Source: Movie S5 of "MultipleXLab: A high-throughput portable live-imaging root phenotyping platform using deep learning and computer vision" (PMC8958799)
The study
The authors build a portable, low-cost macro-imaging system around a consumer digital camera and test it on living plants, including time-lapse filming of roots.

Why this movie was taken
It tests long-term filming outside the laboratory, in a greenhouse (23 °C, 70% humidity). Tomato (Solanum lycopersicum) seedlings grow in a mini-rhizotron: a soil-filled clear Petri dish in which a fine dark nylon mesh keeps the roots visible on its surface. Roots were grown for 4 days, then the meristem was cut off with dental microneedles. These are ordinary colour photographs; no fluorescent marker is described. The movie opens on a wide view of three seedlings labelled "Day 1"; it ends on a magnified section labelled "CUT ROOT, Close-up replay", with day and hour printed and a 0.5 mm scale bar. Sections are replayed, so time is not continuous through the file. The frame interval is not stated, and it is unsure which roots in the wide view were cut.

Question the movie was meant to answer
What happens to a tomato root after its tip is cut off, and when?

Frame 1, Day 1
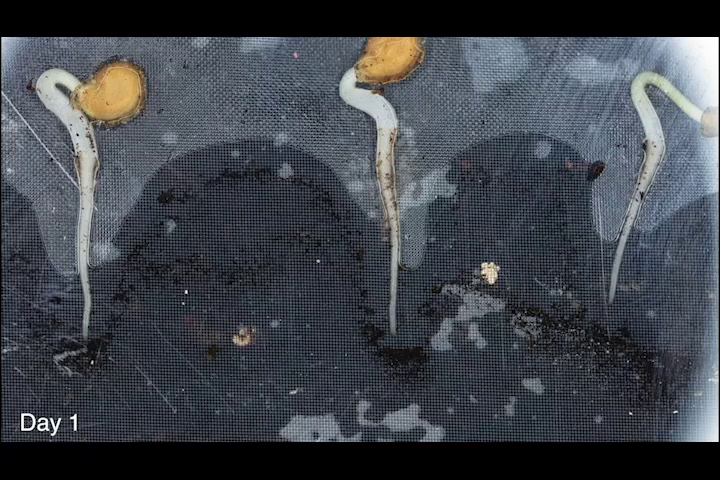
Each tomato seedling is living on seed reserves and has a single primary root growing downward through the soil. At such a root's tip, a cap senses gravity and shields the meristem, where stem cells around a quiescent centre supply new cells. Those cells elongate just behind it and then mature into hair-bearing tissue with working vessels. Auxin flows from the shoot through the stele to a maximum at the tip, which helps maintain the meristem and keep growth going there.

Cutting the meristem off removes the source of new cells and the end point of that auxin stream. The root could rebuild a tip from the stump, as other roots can if the cut is shallow enough, or stop elongating and let lateral roots from the pericycle take over.

For now the seedlings are very young. Their hypocotyls are still bent into hooks, and two remain attached to their seed coats, while the third has a longer, slightly greening arm, so it is probably a little further along. Soil clings from the collar downward, perhaps held by root hairs too fine to resolve. All three roots are slender and unbranched, with no lateral visible. At this magnification I cannot tell which tips, if any, have already been cut.

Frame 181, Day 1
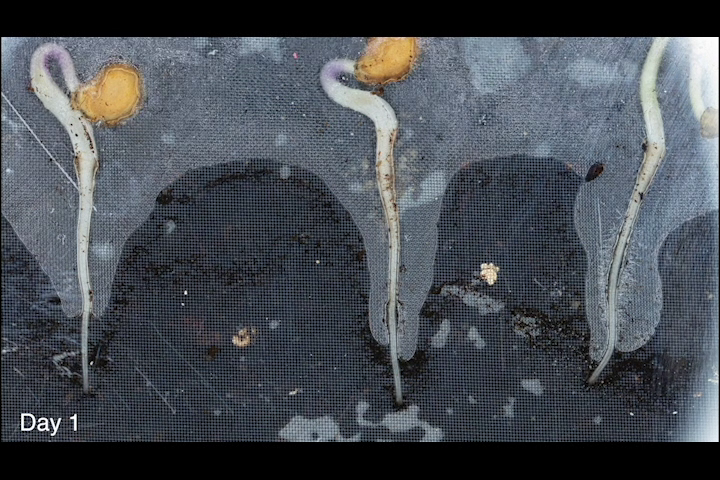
All three primary roots are elongating, and the labels now resolve the earlier uncertainty: the left seedling is the control and the other two are the cut plants. By late Day 1 the middle root has gained about a fifth more than the control and the right root about half as much again. None becomes shorter at any point, so no cut is caught here. A root just robbed of its meristem would be expected to fall behind, so either "Cut" names a treatment still to come, or the cut came earlier and spared enough dividing cells to keep growth going.

The treated roots do differ in direction. The control runs straight down, while the middle root leans slightly and the right root swings more than 30° off plumb in the last hours. Loss of cap cells would impair gravity sensing, but contact with soil or mesh could deflect a root in the same way.

Behind the tip of the right root, epidermal cells are sending out root hairs, visible as a fringe on tissue that has stopped elongating. The pale pocket spreading beside it is probably an air gap where the mesh lifts or water recedes.

The hypocotyls are elongating too, most on the right, where the arch rises out of view. Purple pigment, probably anthocyanin made in response to light, appears in the other two hooks.

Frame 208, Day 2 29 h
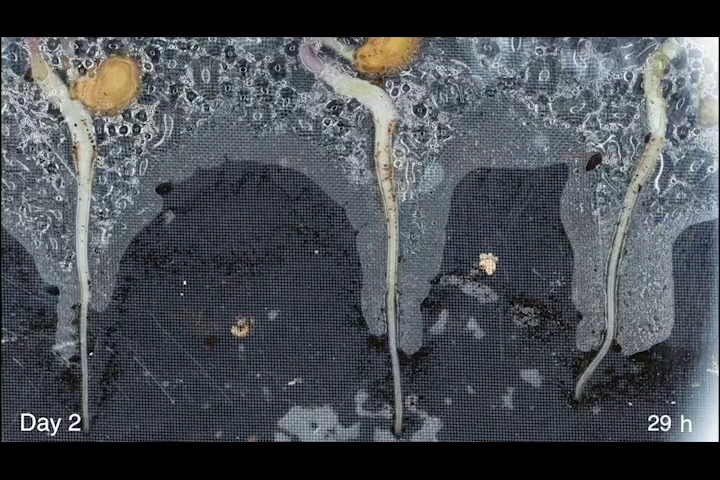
All three primary roots speed up at the start of Day 2, and the control takes the lead. Against fixed soil, the control roughly doubles its late Day 1 pace, while the middle and right roots quicken by about half or a little more. Over this interval the middle root covers about three-quarters of the control's distance and the right root a little over half. This reverses the Day 1 ranking, as partial loss of the meristem in the treated roots might do, but ordinary variation between three seedlings could too.

The plate was probably handled between the two days: the view jumps, and the pocket around the right root shrinks abruptly before opening again along the root by 29 h. Watering at that moment would explain both the refilled film and the faster growth. Neither treated root is shorter after the jump than before it, though growth during the gap could hide the loss of a thin slice. The right root keeps its slanting course.

Refilling hides the root-hair fringe, so its disappearance does not mean the hairs died. Above, the left and middle hypocotyls carry their hooks up and partly out of view, while both seed coats stay behind. Both still show purple pigment.

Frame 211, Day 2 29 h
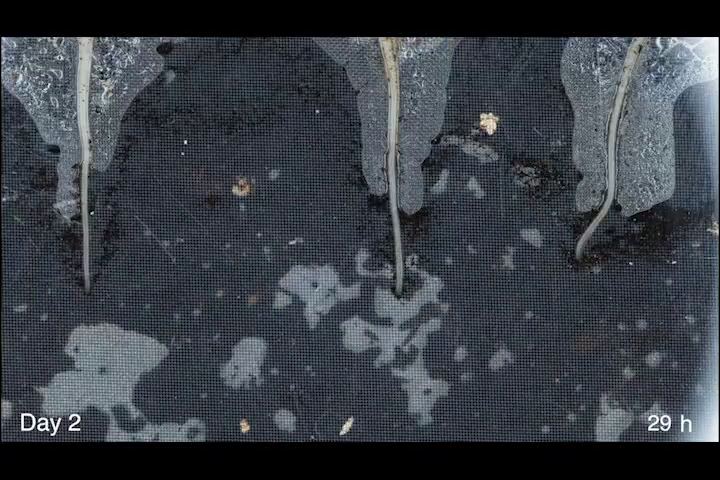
The roots did not measurably grow here: the clock still reads 29 h, and the view has simply moved down the plate. Measured against fixed soil particles, all three tips sit where they were, so this pause says nothing about whether the meristems are active.

The new view does show the youngest part of each root and the soil it would enter next. Each root grades from thick, opaque older tissue to a thinner, greyer end, as expected where cells are newly formed and still expanding. None has a visible lateral, swelling or obvious stump. The control's extreme end looks slightly darker, which could be its cap or adhering soil.

Pale patches lie below the control and around the middle tip. If they are air pockets like those beside the older roots, the tips would meet uneven moisture and contact as they advance, but that is a guess.

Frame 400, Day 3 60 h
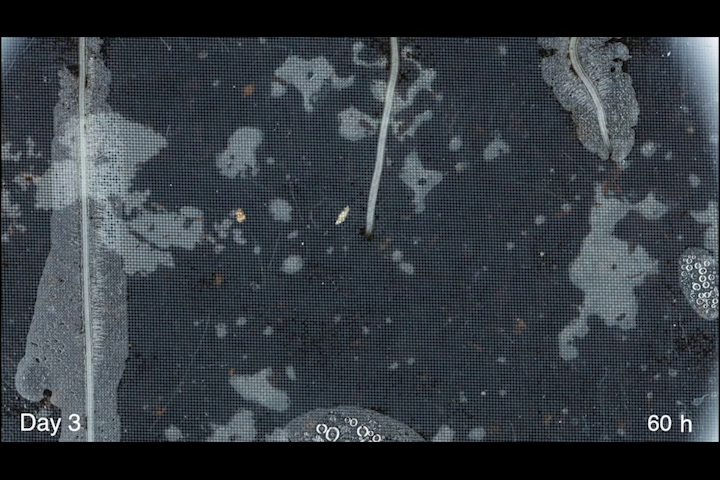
All three roots are still making and expanding cells, but the control pulls far ahead. Against fixed soil, the middle root keeps a fairly steady pace throughout. The control climbs from about 1.4 times that pace at 29 to 34 h to more than double it by 43 h, and runs out of view before 60 h. The right root manages only about 60% of the middle root's pace until roughly 54 h, then recovers to match it. Both treated roots kept up on Day 1, so this widening gap is what loss of part of the meristem would be expected to cause. Yet 31 h of continued growth means that dividing cells remain in both; moisture, impedance or seedling vigour may add to the difference.

The right root swings from its slant through vertical and on to about 35° the other way, easing to about 20° by 60 h, and the middle root leans about 10°, while the control stays plumb. In Arabidopsis, full removal of the columella abolishes gravitropism (PMC5011479), so weakened gravity sensing after cap loss fits, though hidden obstacles could also steer them.

Behind the control's tip, maturing epidermal cells extend a dense hair fringe, as they do along the right root. Pockets now open alongside the advancing control root, strengthening the case for local water uptake, although the root may also be lifting the mesh.

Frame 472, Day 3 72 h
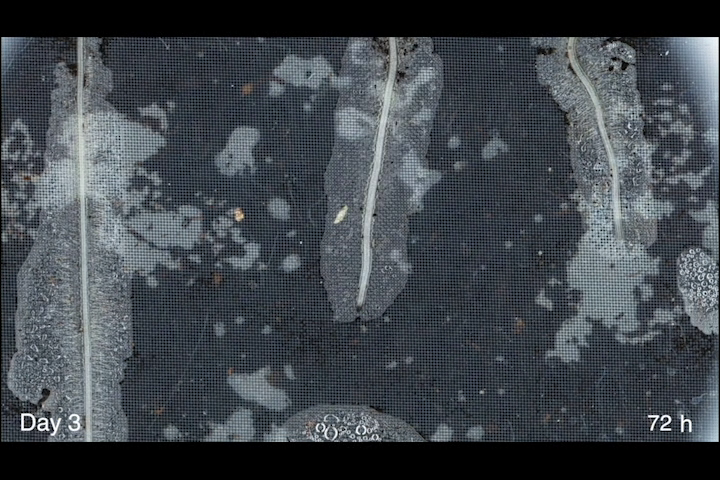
Both treated roots are not only still growing but quickening. From about 66 h the right root roughly doubles its pace and the middle root gains by about a third, so that over the whole interval the right covers at least as much ground. Such a late recovery is hard to explain by stumps using up leftover cells; it fits meristems that are active again, although easier soil or more water could also speed a root.

The right root becomes close to vertical as it speeds up, after leaning about 20° at 60 h, and the middle root runs nearly straight down until about 70 h. Pace and direction recover together, as expected if a working cap and meristem have been restored, but no cells can be seen at this magnification.

Older epidermis keeps maturing behind the tips. The control's hair fringe lengthens and spreads to both sides, enlarging its absorbing surface, and the right root's hairs lengthen before fine droplets obscure them.

The middle root pushes through wet contact until 71 h, then a pocket opens abruptly along its whole visible length by 72 h. The pocket follows the root while distant ones barely change, so local uptake may have thinned a water film until it broke. Mesh lifting or handling could also explain it.

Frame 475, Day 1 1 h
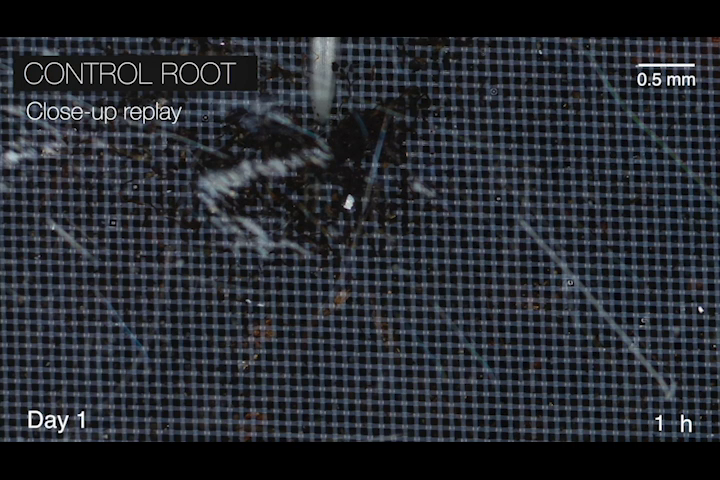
The control root has not shrunk back: the replay returns to 1 h, when its growing end was just entering this part of the plate. It sets the intact reference for a cut root. The end is pale, smooth and gently tapered, about 0.2 mm wide by the scale bar, with roughly the last 0.6 mm in view and no hairs on it. That fits the youngest zone, where the cap covers the meristem and the epidermis has yet to make hairs.

Such a short region, probably holding most of the dividing cells, shows how precise the cut must be and why a shallow one could escape notice in the wide view. The extreme end fades into dark soil, so cap and meristem cannot be told apart; soil shading remains a good explanation for the darker end noted earlier. The pale streaks nearby do not arise from the root, so they are not hairs. A single moment gives no growth rate.

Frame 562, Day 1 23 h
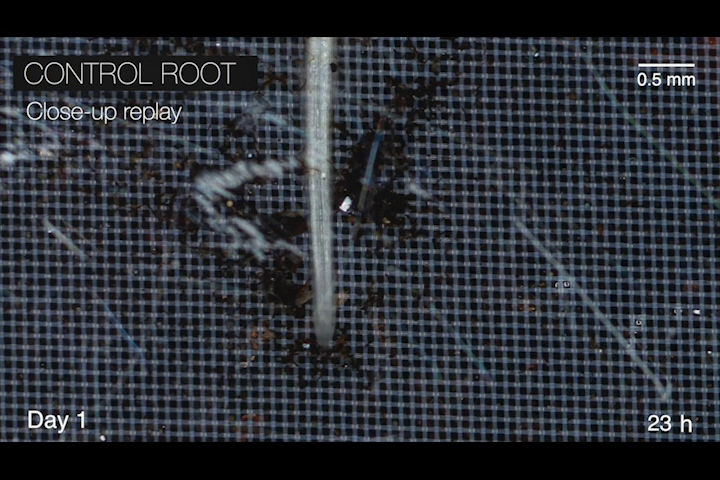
The intact control root is elongating and speeding up, covering about 2.1 mm in 22 h by the scale bar, or roughly 0.09 mm/h. Its pace rises from about 0.04 mm/h in the first hours to about 0.1 mm/h or more after 16 h. Such growth needs water-driven expansion of cells just behind the meristem, while the meristem keeps replacing cells that leave it. The acceleration could mean that more cells are expanding or that resistance has fallen; the frames cannot separate these.

The tip remains narrow and tapered and pushes almost straight down, with dark soil collecting around it as it advances. It is probably displacing grains against the mesh, with cap cells and mucilage easing its passage.

Behind the tip, the tissue becomes more opaque with lengthwise streaks, consistent with files of elongated cells. No clear hair fringe appears across the visible 2.7 mm or so, which suggests hairs emerge farther back, although short hairs could be hidden by the mesh.

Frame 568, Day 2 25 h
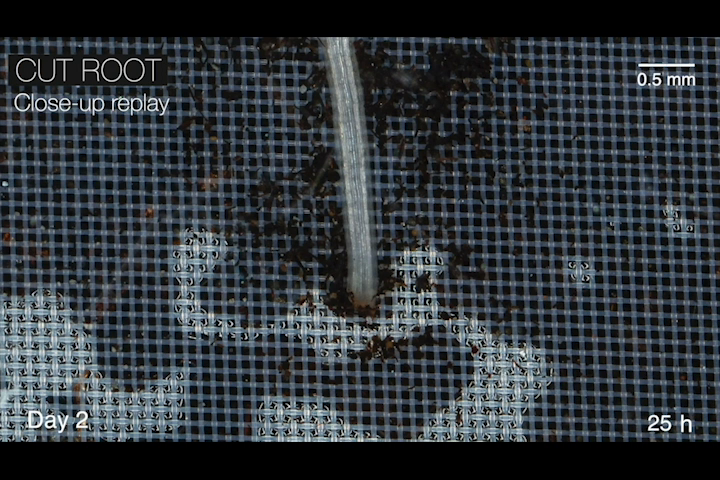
The control root keeps elongating at its established pace, gaining roughly 0.2 mm from 23 to 25 h while its tip stays tapered, so its meristem and elongating cells are probably still in balance. A pale pocket with droplets opens beside its older tissue at about 24 h, most likely a local change in the water film.

The view then switches to a different plant, the cut root at 25 h, so the change of shape is not the control responding. This root, about 0.2 mm wide, ends more bluntly. Its lengthwise cell files run close to a short, translucent, faintly brown end. That could be a stump whose severed cells have oxidised phenolics, but soil stain or a cap pressed into soil would look similar.

The pockets around its end match those near the middle tip at 29 h, so it is that plant. In the wide view it grew on, though at a falling fraction of the control's pace, so a cut here must have been shallow enough to leave dividing cells. The cut root is magnified about 13% more than the control under the same scale bar, judging by the mesh, so their millimetre rates are not directly comparable.

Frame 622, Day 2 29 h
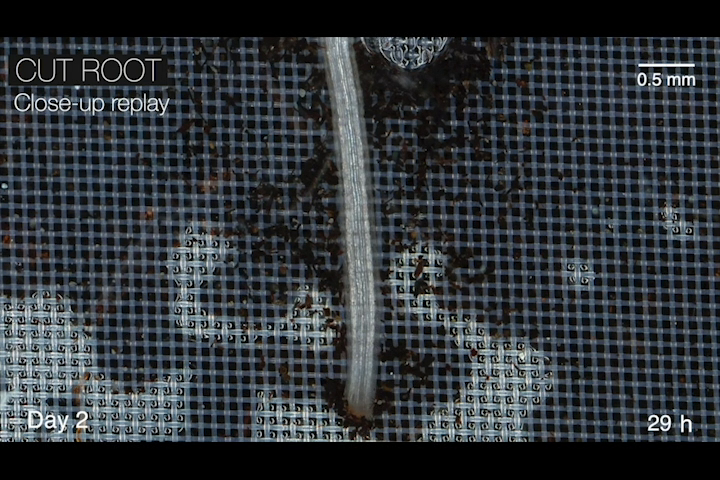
This root, labelled as cut, is elongating strongly and steadily, gaining about 1 mm from 25 to 29 h by the scale bar, or roughly 0.25 mm/h. The older part keeps its curve and position, so the push comes from cells expanding close behind the tip. A freshly severed stump can coast for hours on such cells, but I would expect it to slow, and this one does not. Either the cut is very recent, or it spared dividing cells that still supply the elongation zone; the middle root's long later advance in the wide view requires such cells.

The brownish, translucent end travels with the root. It is therefore part of the tip or soil stuck to it, which weakens my wound-browning idea and fits adhering soil over a cap or stump; the blunt outline alone does not show a cut.

As the tip crosses the pale pocket, the gap closes around it by about 26 h, probably because the root bridges it with water and pushed soil, restoring wet contact. The newly exposed flanks show no clear hairs, as expected for young tissue.

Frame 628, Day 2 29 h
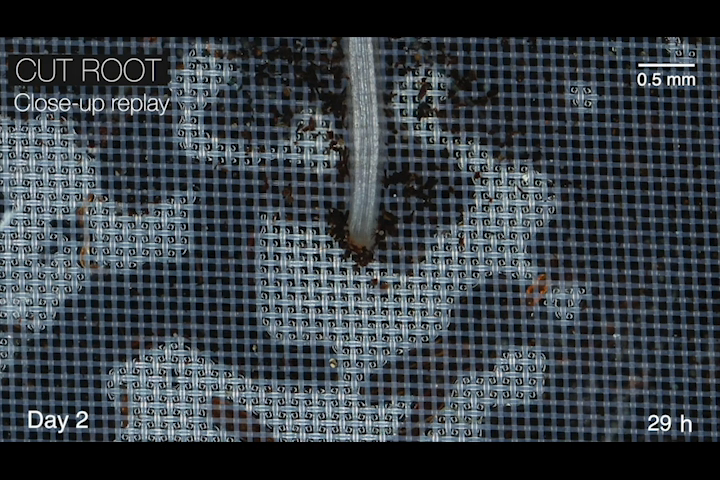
The root shows no measurable growth here: the clock stays at 29 h, and measured against the fixed pockets its tip sits essentially where it was, because the view has simply moved down the plate. This is not the growth arrest a cut would cause.

The new view does show what the root must grow into. Its tip lies at the edge of a large pale pocket, with wet, dark contact around its flanks and more pockets beyond. Crossing a gap would briefly cut the tip off from water and support, so how the root is doing next will partly reflect this patchy surface as well as any injury. Dark grains collar the end, probably held by cap mucilage and a water film, and they hide its outline, so I still cannot tell an intact cap from a shallow cut. The pockets match those around the middle tip at 29 h in the wide view, supporting that identification.

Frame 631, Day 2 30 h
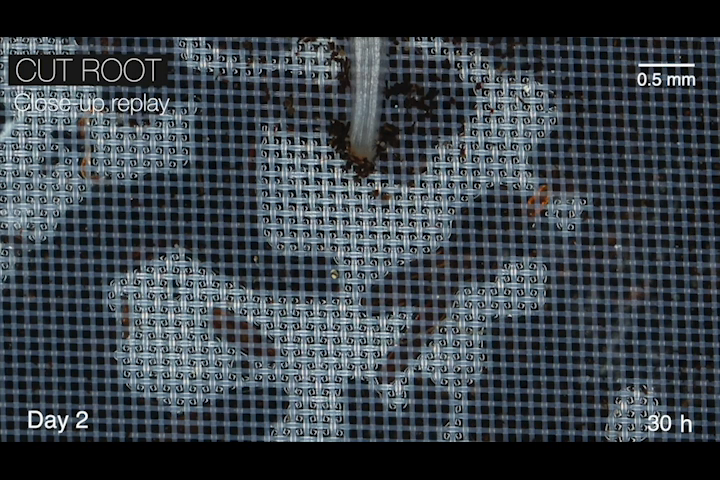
The root has made no measurable advance against the fixed soil grains and pocket edges, because most of the apparent movement is the view travelling farther down the plate. Its end still sits in the same collar of grains at the pocket's edge.

At its earlier pace of about 0.25 mm/h, a full hour would have carried it well into the pocket. The clock has only just changed to 30 h, so much less than an hour has probably passed, and this stillness is not evidence that cell expansion has stopped. The wide view, measured against fixed soil, showed no pause in the middle root or the control between 29 and 34 h. I see no new wound surface, shortening, swelling or lateral, although the adhering soil could hide a small cut. The steady pockets suggest little water redistribution.

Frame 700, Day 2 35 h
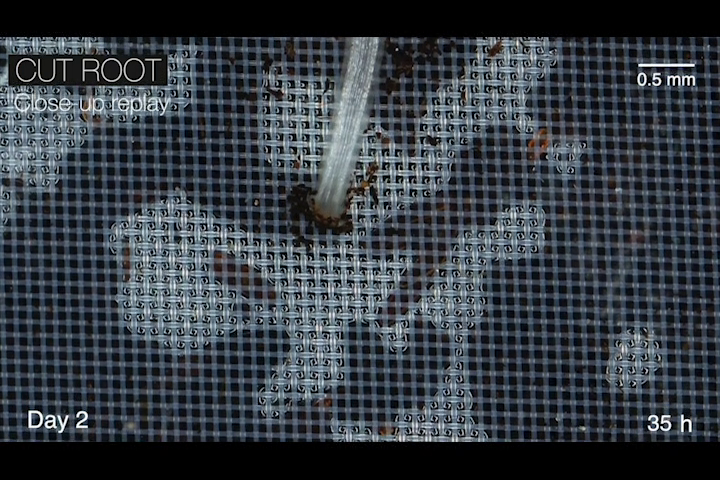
The root is still elongating, so the stillness at 30 h was not an arrest. Against fixed grains its tip advances about 1 mm in 5 h, roughly 0.2 mm/h, little slower than before. Cells behind the tip must still be taking up water and expanding, most simply with dividing cells that the cut spared still supplying them.

The root crosses the large pocket while dry-looking surface persists on both flanks, unlike the earlier gap that closed around it. It probably draws water through older tissue or its hidden soil-facing side.

New growth veers about 12° off vertical, away from the earlier line. Uneven resistance from grains could do this, and so could weak gravity sensing if the cut took cap cells. The soil collar travels with the tip, and the visible end becomes broader and blunter. Mild swelling under resistance, or a tip turning behind the grains, could explain this; no clear wound appears.

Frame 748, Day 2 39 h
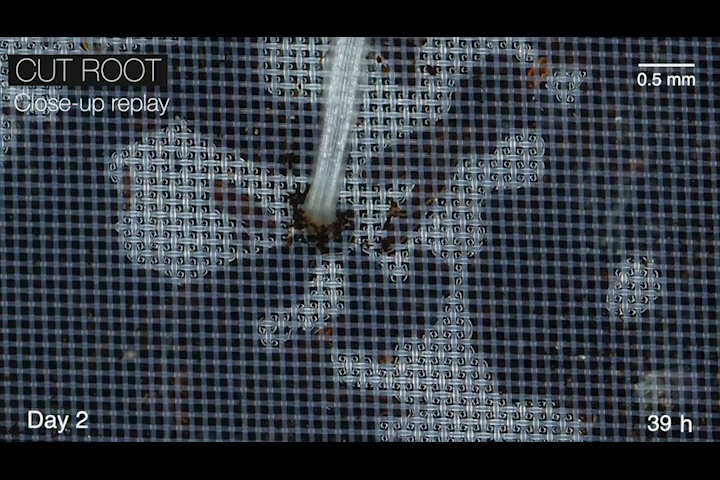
The root is still elongating at nearly the same pace: against fixed soil and pocket edges its tip advances about 0.7 mm in just under 4 h, roughly 0.19 mm/h, compared with 0.2 mm/h before. The difference is within reading error, so this is not the fading expected of a stump using up its last expanding cells. Dividing cells are probably still feeding the elongation zone.

The pocket now behaves like the earlier one. From about 37 h wet contact spreads across the gap just ahead of the tip, and by 39 h it splits off the lower pocket, probably because the root and its soil press against the mesh and draw a water film across. Loose grains shift ahead as well.

Lengthwise cell files run into a short, translucent, blunt end, slightly flared and without visible hairs. Grains still hide its extremity, so it could be a pressed cap or a shallow wound.

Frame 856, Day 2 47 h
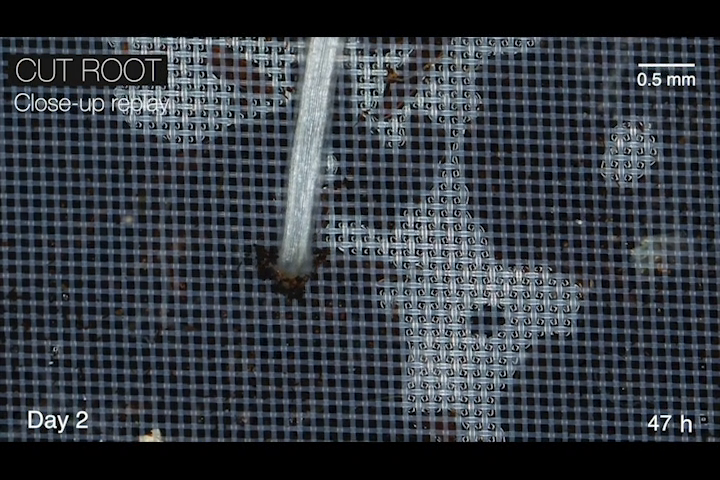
The root keeps up its pace after a brief, mild lag. Against fixed pockets the tip advances about 1.6 mm in 8 h: it slips to roughly 0.16 mm/h between 39 and 42 h, then holds about 0.2 mm/h to 47 h. That makes over 4 mm of new root since 25 h. Cells already in the elongation zone would probably be used up by now, so dividing cells are most likely still supplying new ones, as they could if the cut was shallow.

The lag comes while the end is flared behind its soil collar, and the end is narrower again from about 41 h. That favours temporary resistance over a stump running out of cells or lasting wound swelling. New growth still leans 7 to 9° off vertical, so gravity does not yet fully set its course.

The pocket ahead closes as the tip crosses it by about 44 h, leaving a small remnant alongside, so wet contact is again restored around the tip. The soil collar still hides the extremity, and no lateral or clear hairs appear.

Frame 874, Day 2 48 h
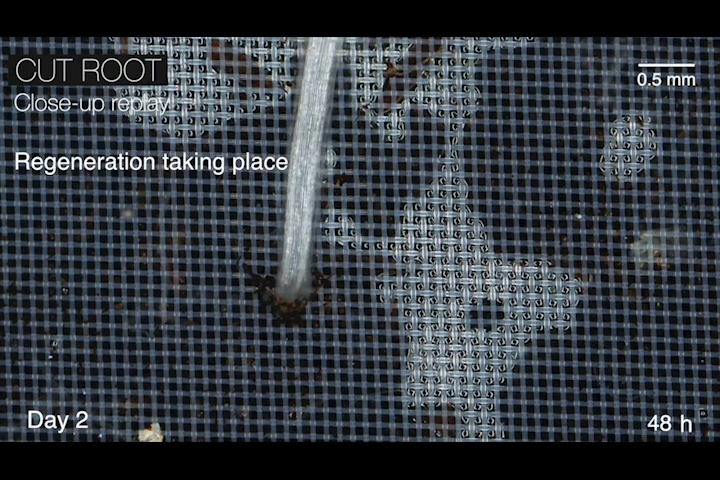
The root keeps elongating while, according to the authors' new caption, it is regenerating its tip. Together with its uninterrupted growth, this suggests that the cut came before this point and was shallow enough to leave dividing cells that kept supplying the elongation zone. Against fixed soil it gains roughly 0.25 mm between the 47 h and 48 h readings, similar to or slightly above its earlier pace, so rebuilding does not require growth to stop.

In Arabidopsis, cuts that remove the whole stem cell niche can still be followed by tip regeneration, with roots followed for 5 days, and a return of growth along gravity is the usual sign of success (PMC5011479). Something similar is plausible here, with remaining meristem cells taking over the lost identities, but this movie cannot show those cells. The visible end is still blunt, translucent and slightly flared inside its soil collar, with no clear new cap, and no lateral is taking over.

Part of the pocket beside the tip narrows, probably as water refills next to the root.

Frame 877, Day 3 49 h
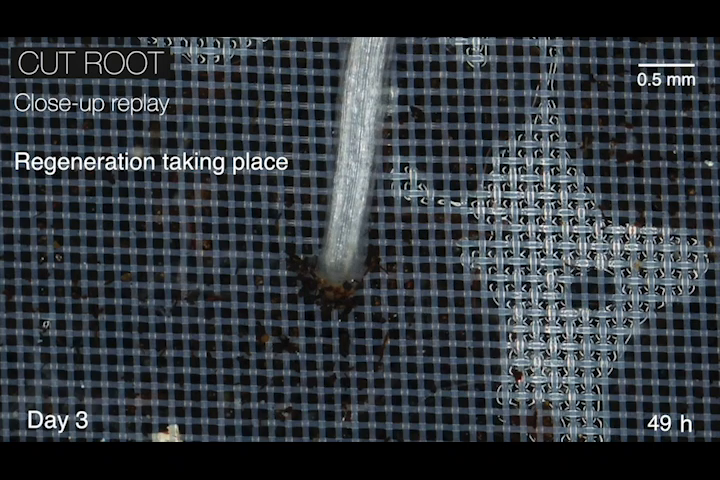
The cut root is still in its regeneration phase and has changed little in this hour. Measured against the pocket edges and fixed soil flecks, its tip has probably advanced only about 0.05 to 0.1 mm. Since the clock has only just reached 49 h, this is not good evidence of slowing. The root has not thickened: it and the mesh have enlarged together by about a quarter because the view was magnified. The scale bar stayed the same length, so millimetre rates from here on read about a quarter too high beside the earlier ones.

At this magnification the lengthwise cell files run almost to a short, translucent, rounded end without visible hairs. That end could be young, densely dividing tissue, perhaps with a rebuilding cap, or simply mucilage and water around a healing stump. The brown grains still clinging to it hide the boundary. The pockets keep nearly the same outline, so the water around the tip seems stable, and no lateral is emerging from the visible flanks.

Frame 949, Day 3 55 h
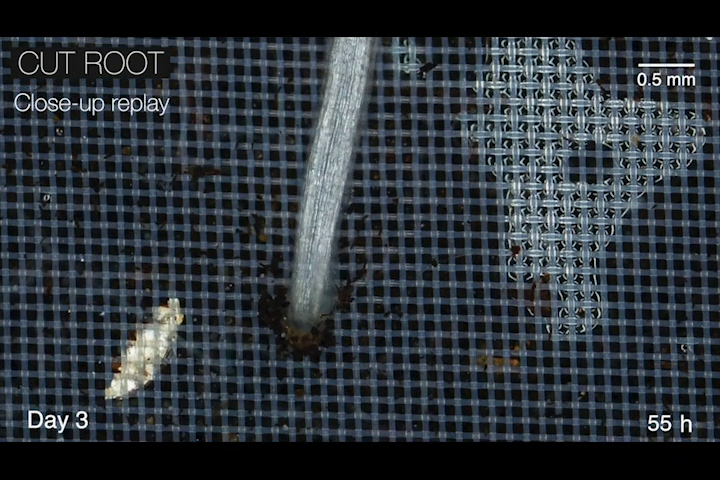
The cut root is elongating vigorously through its labelled regeneration phase. Against fixed soil and pocket edges its tip advances about 1.5 mm in 6 h, roughly 0.25 mm/h, or nearer 0.2 if the scale bar was not adjusted for the zoom. The pace stays fairly even, so the small step at 49 h was not a slowdown. Sustained growth means cells still enter and expand in the elongation zone, probably from meristem left above a shallow cut.

The authors' caption disappears by 53 h, but no abrupt change in the tip marks completion. Its end stays short and translucent inside the soil collar, so a rebuilt cap cannot be confirmed.

Growth veers sideways until about 52 h, then turns closer to vertical. That would fit regained gravity sensing, though an obstacle could also have deflected it. The advancing end sheds grains along its flanks and gathers others ahead, and the newly exposed tissue shows no clear hairs or laterals.

